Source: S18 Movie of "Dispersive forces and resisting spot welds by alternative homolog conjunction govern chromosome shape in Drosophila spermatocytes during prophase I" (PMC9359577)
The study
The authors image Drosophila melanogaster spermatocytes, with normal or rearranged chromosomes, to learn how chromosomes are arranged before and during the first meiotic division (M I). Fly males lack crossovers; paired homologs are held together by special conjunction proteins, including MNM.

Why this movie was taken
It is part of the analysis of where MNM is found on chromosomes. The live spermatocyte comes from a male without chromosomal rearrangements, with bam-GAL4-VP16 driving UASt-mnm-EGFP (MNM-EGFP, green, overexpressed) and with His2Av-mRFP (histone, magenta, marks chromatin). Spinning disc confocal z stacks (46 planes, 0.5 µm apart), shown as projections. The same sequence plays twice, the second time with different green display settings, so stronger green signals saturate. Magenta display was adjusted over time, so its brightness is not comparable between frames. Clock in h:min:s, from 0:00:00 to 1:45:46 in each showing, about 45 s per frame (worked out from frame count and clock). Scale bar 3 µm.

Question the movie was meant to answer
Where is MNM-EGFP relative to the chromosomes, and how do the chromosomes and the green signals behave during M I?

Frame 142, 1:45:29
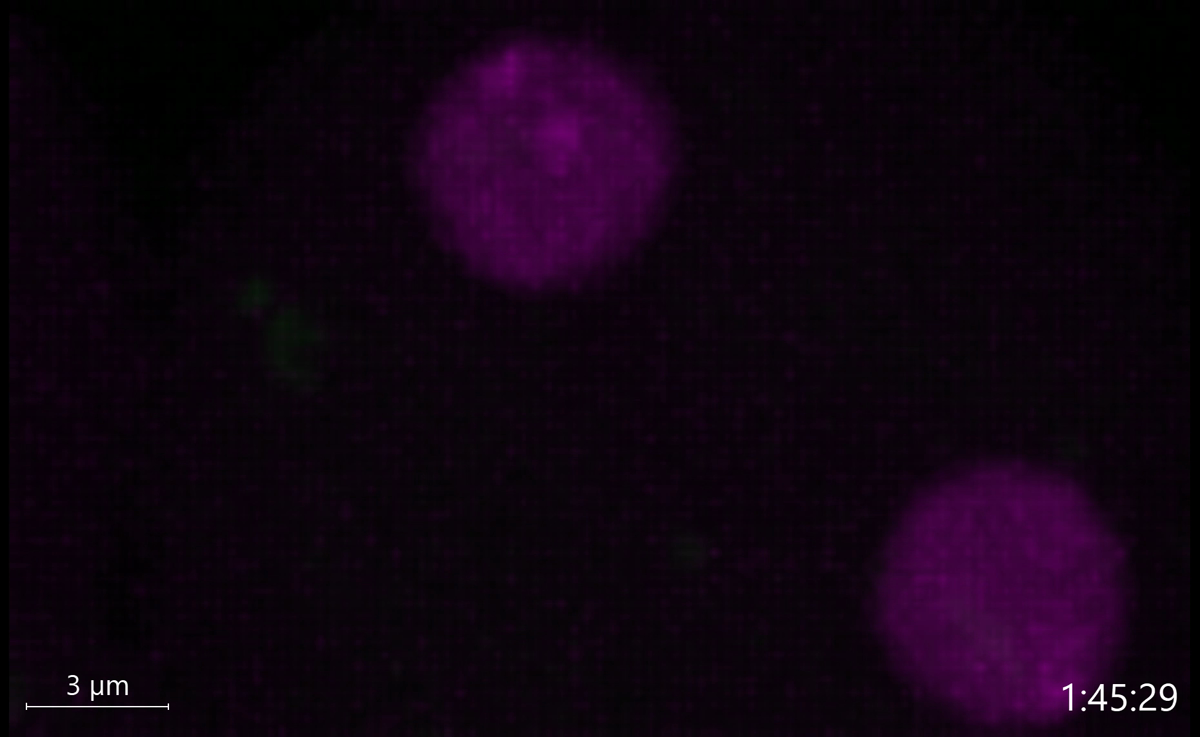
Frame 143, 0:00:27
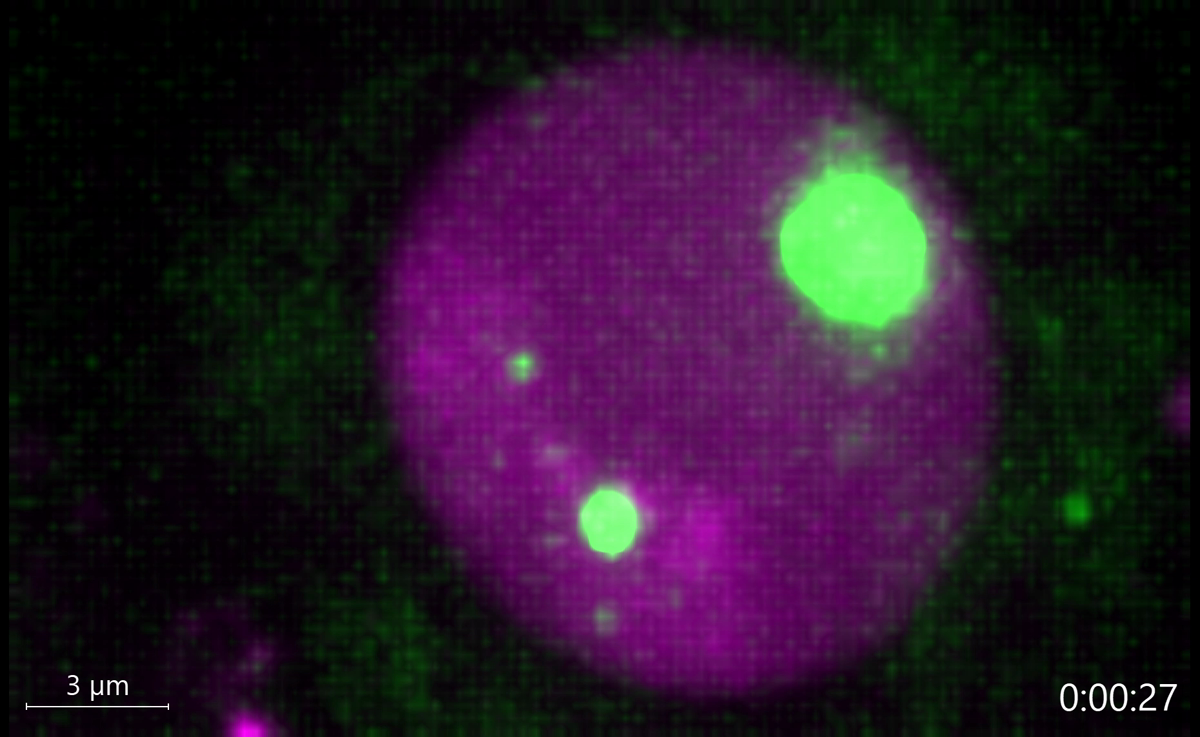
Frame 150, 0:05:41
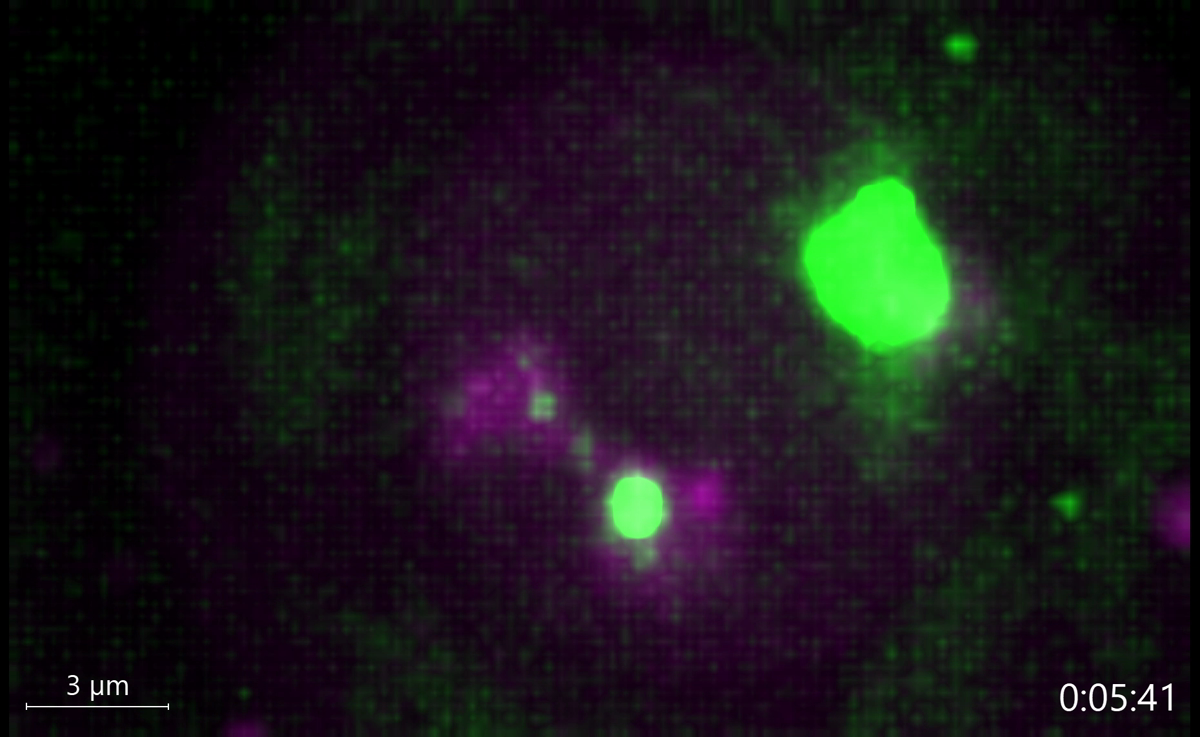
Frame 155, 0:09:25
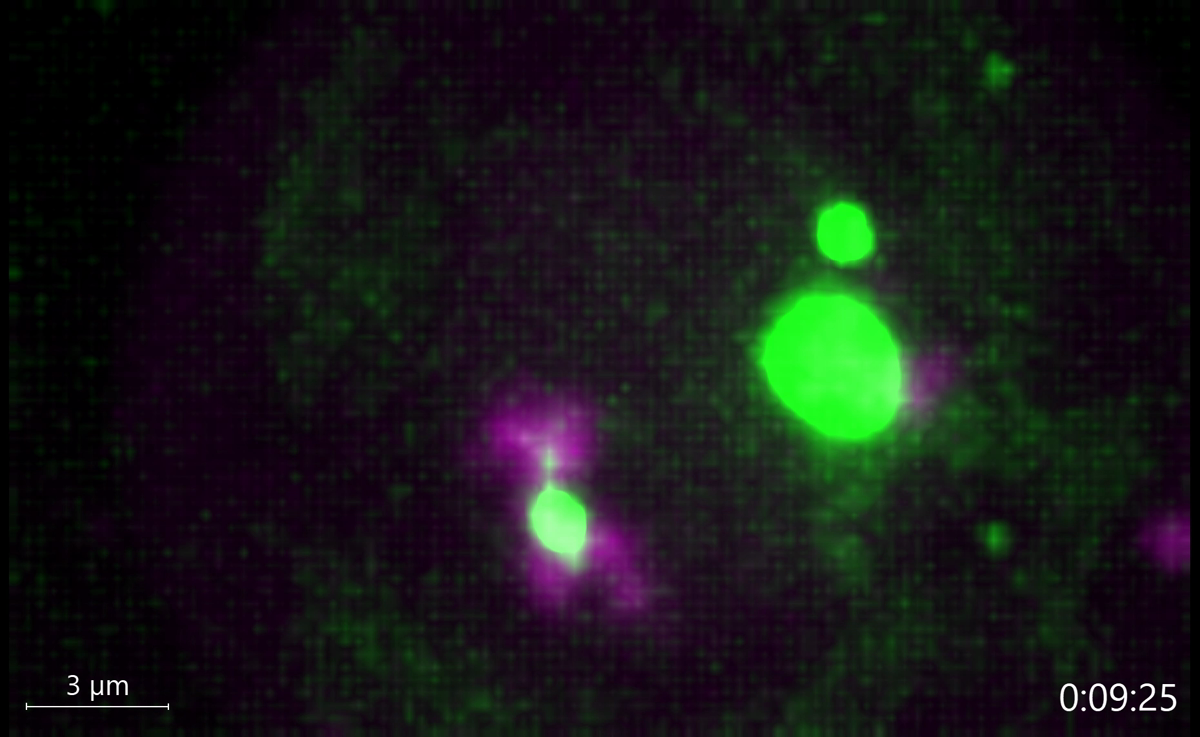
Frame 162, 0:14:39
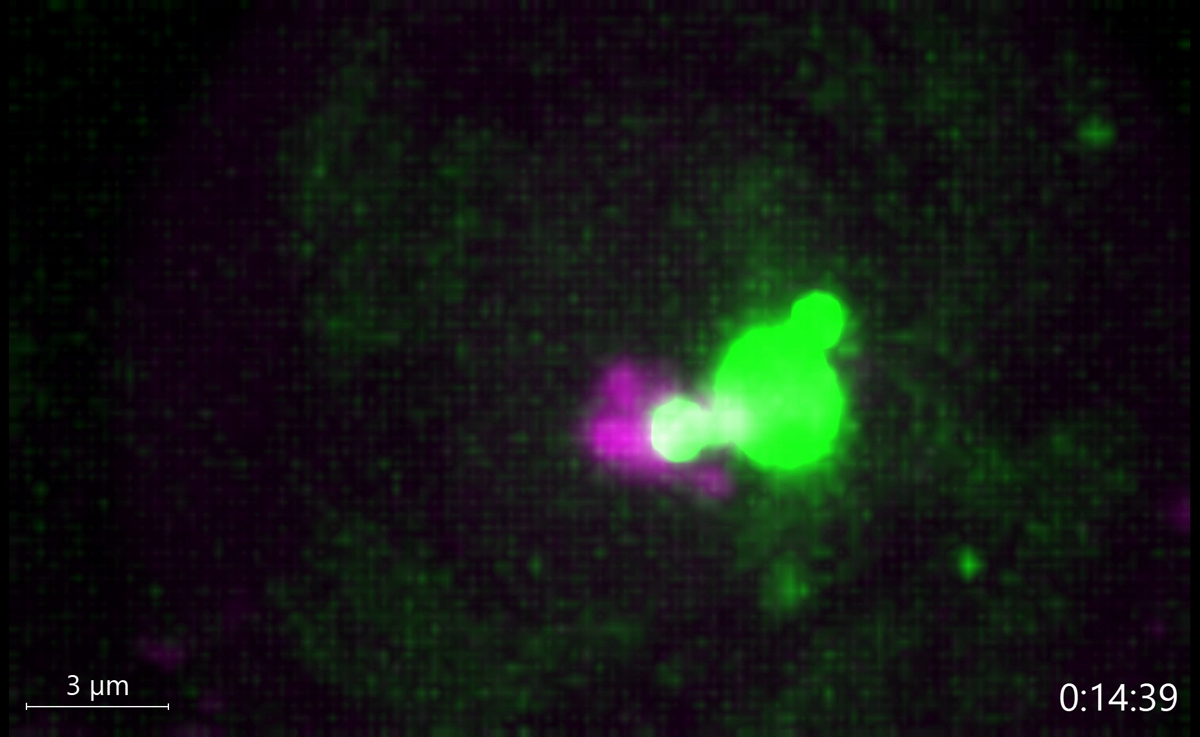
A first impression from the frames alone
A line of MNM foci bridges two chromatin territories and shortens as chromatin condenses. Seen: at 0:00:27 faint MNM spots line up between two separate chromatin patches. During condensation the minor focus closes on the compact dot from about 4 to 1.3 µm, and at 0:08:40 a thin MNM-positive bridge joins the two masses. The study's S17 movie labels this arrangement as conjoined chr2 and chr3 bivalents. Inference: a few discrete MNM sites act as point linkages that hold even non-homologous bivalents together. The territories may pull against a tether in prophase, with the chromatin drawing together once that pull stops.

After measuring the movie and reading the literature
Glue-protein spots linking two chromosome pairs draw together
In one fly sperm-precursor cell making too much of the pairing protein MNM, two different chromosome pairs joined by a strong MNM spot and a thin chromatin link come about twice as close within a few minutes around nuclear-envelope opening, which the paper already shows for this very cell and explains as abnormal joining.

First the limits: this is one cell in projection, without locus labels or a cut, so tension on the link and the identity of the two masses cannot be tested here.

Fly spermatocytes push chromosome pairs into separate territories and hold homologs together with proteins including MNM. This cell overexpresses MNM-EGFP and has its two large autosomal bivalents joined.

The observation holds. The upper minor focus stays 3.8-4.3 µm from the compact dot, then falls from 4.2 to 1.5 µm in about 2.25 minutes and to 1.3 µm soon after. A focus on the other side closes in more gradually, from 2.0 to about 1.1 µm, with gaps in its detection. A fainter focus lies on the path in 9 of 9 frames, against 4 of 63 paths turned in other directions; its position varies, so it may not be one object. Two chromatin masses are joined by a thin link and approach from about 4.8 to 2.2 µm, after most of the diffuse nuclear histone signal is gone. At 0:08:40 a continuous MNM bridge cannot be told from overlapping spots beside a saturated dot.

There is no independent repeat. S17 is this same cell at frame 154. It does show that the foci then lie within about 0.4-0.6 µm in depth.

The explanation is mostly the paper's own. It reports six such cells, one strong junction dot, one weak dot in each bivalent, and joint movement. Fig 6C shows the masses apart and then together. The first reader's claim that a few MNM sites hold non-homologs together is too broad: the paper gives the junction to the one strong dot, finds MNM dots on univalents too, and regards the link as an overexpression effect.

The pull-and-release idea is open. One measurement speaks against simple uniform condensation: separation falls to 0.43-0.47 of its start, mass size only to 0.73-0.79, at four thresholds. But a link that condenses or leaves the envelope would do the same. Normal bivalents shorten around envelope breakdown, and the paper ascribes the drawing together of connected chr3 pieces to condensation. Dispersive forces resisted by spot welds are already its title argument.

What is left is a faint extra focus and a distance curve from a single cell.

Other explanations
1. Elastic recoil of a link under tension in prophase: plateau then fast approach and excess shrinkage of separation fit; but there was no cut, and link condensation or release from the envelope predicts the same. As a contribution about 25%; as sole cause about 5%.
2. Projection rotation or overlap: distance stays low in frames 152-159 while the group turns and S17 gives near-equal depth at 0:08:40; earlier depth unknown. About 4%.
3. Noise for the intermediate focus: 9/9 frames against 4/63 turned corridors. About 3%, but single identity unproven.
4. Individual minor dots off conjunction sites: the paper finds MNM dots on univalents. Open, about 30% for any one minor dot.
5. Both masses are one bivalent: about 5%; the paper assigns chr2-chr3, no locus label here.
6. Residual DNA link (for example pericentromeric) with MNM as bystander: about 15%; the paper's failure to see this without MNM overexpression speaks against it.

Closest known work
Nearest: PMC9359577 (source, opened): same cell, same conjoined arrangement, same spot-weld and dispersive-force model. Left as new: the faint intermediate focus and the distance trace, in one cell.
PMC5957430 (passages opened): inter-kinetochore distance of normal large bivalents falls with condensation around NEBD; within, not between, bivalents.
PMC9767379 (passages opened): SUM proteins as an indiscriminate glue, safe only if applied after territories separate; no such cell.
PMC8559962 (passages opened): AHC set up while chromosomes intermingle might link non-homologs; cites prolonged Prod giving bridged territories.
PMC6538143 (passages opened): same transgene, about 2.6-fold overexpression; passages seen do not describe a chr2-chr3 link.
PMC9612826 and PMC2562520: abstracts only.

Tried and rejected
Intermediate focus as noise: rejected by turned corridors. S17 as independent repeat: rejected, same cell. Excess shrinkage as a threshold effect: rejected at four thresholds, but it does not tell recoil from link condensation. Continuous bridge at 0:08:40: undecidable beside the saturated dot. Two searches for linked bivalents or tether recoil gave nothing closer.

